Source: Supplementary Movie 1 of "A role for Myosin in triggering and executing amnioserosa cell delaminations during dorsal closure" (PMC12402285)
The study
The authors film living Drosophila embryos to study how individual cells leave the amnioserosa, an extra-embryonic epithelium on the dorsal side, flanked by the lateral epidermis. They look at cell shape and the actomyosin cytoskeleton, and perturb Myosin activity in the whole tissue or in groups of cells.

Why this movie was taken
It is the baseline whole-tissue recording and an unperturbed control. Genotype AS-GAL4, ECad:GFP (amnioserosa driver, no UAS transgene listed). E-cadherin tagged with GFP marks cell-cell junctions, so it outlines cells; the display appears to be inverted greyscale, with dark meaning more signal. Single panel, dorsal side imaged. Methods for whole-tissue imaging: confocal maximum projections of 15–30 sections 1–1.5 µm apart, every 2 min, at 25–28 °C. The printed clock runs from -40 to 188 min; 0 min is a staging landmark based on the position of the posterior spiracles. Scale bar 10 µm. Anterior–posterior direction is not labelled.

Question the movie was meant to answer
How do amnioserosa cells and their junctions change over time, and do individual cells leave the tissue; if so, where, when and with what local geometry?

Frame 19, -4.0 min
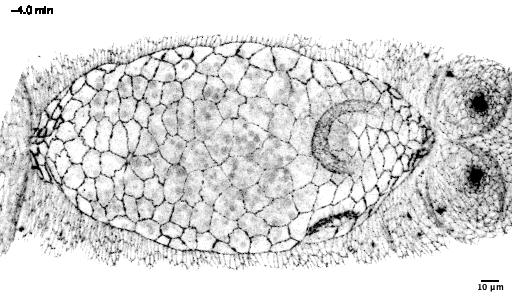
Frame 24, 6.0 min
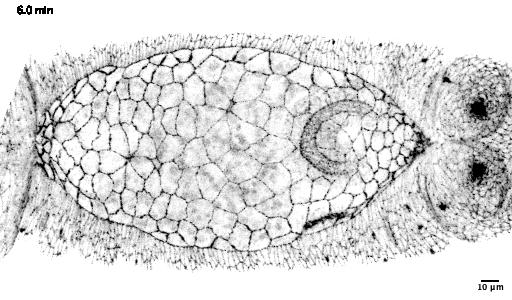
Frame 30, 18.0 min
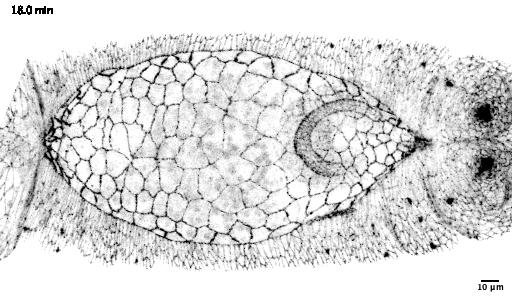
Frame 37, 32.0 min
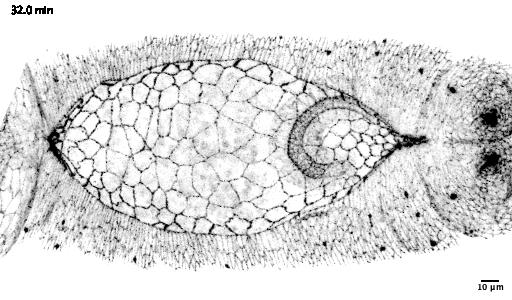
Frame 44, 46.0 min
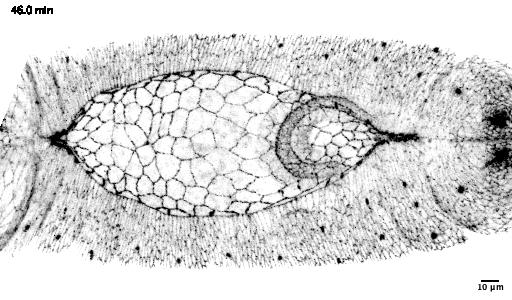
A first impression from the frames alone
Individual cell losses are biased anteriorly and cluster in space and time. Seen: eight interior apices shrink over about 8–16 min and do not reopen, at about 0, 6, 10, 22, 22, 34, 60 and 62 min. Six lie in the anterior third. The third rosette forms about 15 µm from the first, and a triangular cell caught between those two rosettes closes next, at 34 min. Inference: one departure may raise the chance of the next by stretching, reorienting or crowding nearby cells. A regional tension or fate difference could give the same cluster. Extrusion of a minority of amnioserosa cells is established; local propagation between them is the less expected possibility. Eight events in one embryo are few.

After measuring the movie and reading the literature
Cells leave mainly anteriorly; clustering remains unproven
In one fly embryo all 15 cells the authors marked as dropping out of a temporary tissue lie in its front half, a bias already reported, and whether one cell's exit prompts the next was not tested.

The test that the propagation idea needs, closeness in both space and time over many embryos, was not run: only one control embryo has its losses mapped, and automated tracking failed. No ablation exists. What follows supports a regional bias, not a cause.

The amnioserosa loses a minority of its cells one by one while the epidermis closes over it. The first reader listed eight losses in this control embryo. I followed five of them at high zoom; all shrank, left a rosette or a new junction, and did not reopen. The two late ones are visible only at sheet resolution, and one of the pair at 22 min was not identified. The list was incomplete: an elongated cell touching the first rosette had gone by about -7 min, and the authors' map of this same movie, Fig. 3A, colours about fifteen cells, three at the anterior canthus.

Fifteen of fifteen coloured cells lie in the anterior half, which holds 48% of the area; eleven lie in the anterior third. This is already in the paper, which says that losses occur mostly in the anterior half and at the posterior canthi. One independent embryo, with a caspase reporter, shows mainly anterior foci outside the canthus, though with a later mid-length focus and weak posterior ones.

Clustering is weaker. Twelve pairs among the fifteen cells lie within about a cell spacing, against 3.2 under uniform placement (p<0.001), 6.3 under an anterior-matched null (p=0.017) and 7.4 under a 22-um regional null (p=0.076). For the twelve interior cells p is 0.041 with anterior matching, 0.18 with margin matching and 0.085 with the regional null. Positions come from a small figure and a rough segmentation. In the reporter embryo four early anterior foci are about 25 um apart, wider than a cell.

Four neighbouring losses, at about -7, -3, 8 and 34 min, the last between two rosettes, look like a sequence. They were picked by eye; two other losses fall outside it, and shared local fate would look the same. The paper reports earlier caspase-sensor activation in anterior cells, more delamination of cells with more Myosin than neighbours, and no evidence that neighbours actively contribute. A regional predisposition is therefore the best reading, at about 65%, with its cause untested here.

The nearest other paper that I opened, PMC11472926, reports a switch from isolated to clustered apoptosis in pupal larval epidermis. What remains new is only the untested question of whether clustering exceeds the regional bias in normal amnioserosa. Older papers cited by the source, and the images inside its supplement, were not opened.

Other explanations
1) Local propagation: one exit raises a neighbour's chance; about 12-15%. For: neighbouring losses at about -7, -3, 8 and 34 min, the last a cell between two rosettes. Against: 4 losses in sequence in one embryo, chosen by eye; gaps about 4 to 26 min; the mid-dorsal loss at 4-8 min and the thin cell at 22-24 min lie outside the sequence; interior clustering is not significant with margin or 2D nulls; GC3Ai early foci are separated; the paper found no evidence for an active contribution of neighbours to delamination. Needed and not run: space-time permutation over many embryos, ablation.
2) Small patches of shared fate or contractility; about 15%. For: the marked cells in Fig. 3A, and especially 3B, look like dorsoventral chains. Against: judged by eye; no marker; Fig. 3C is more scattered. Same contact pattern as rival 1.
3) Posterior losses hidden by yolk, hindgut or projection; about 5% as main cause. Against: many posterior junctions stay traceable and the GC3Ai reporter shows few early non-canthus posterior foci. Not measured as a detection rate.
4) Reversible pulsing mistaken for loss: excluded for the 5 events followed.

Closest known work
PMC12402285 (source, opened): same embryo; reports and draws the anterior bias. Left over: no test of neighbour clustering or timing.
PMC11472926 (passages opened): pupal larval epidermal cells of Drosophila switch from isolated to clustered apoptosis when endocytosis and EGFR/ERK signalling fall. Same: neighbour-dependent loss in a disappearing fly epithelium. Different: tissue, stage, measured ERK; early on, ERK in neighbours prevents clustered death.
PMC10108703 (search abstract only): EGFR-mutant embryos show a cascade of extrusions; mutant, other epithelium.
Searches returned no spatial or temporal clustering test for amnioserosa delamination. The source's refs 15, 17, 18 and 30 were not read, so absence from print is not shown.

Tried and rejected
Optical-flow tracking of the 15 marked cells failed (labels collapsed together) and was discarded; times are by eye. Watershed over-segmented the yolk-covered interior and supplied only null positions. Nulls with 20 px exclusion (all p<0.01) were set aside as unfair to the null. Near-duplicate consecutive frames: none under the threshold used. MOESM2 is a crop of this movie (inferred from 15 frames of 80x80 px; file numbers are offset by one because of Movie 1B), MOESM7 the MbsN300 embryo, MOESM10 a small high-zoom field, MOESM15 a mosaic prd-GAL4 embryo; none was scored for losses. GC3Ai foci were located by eye, not segmented or tested statistically.

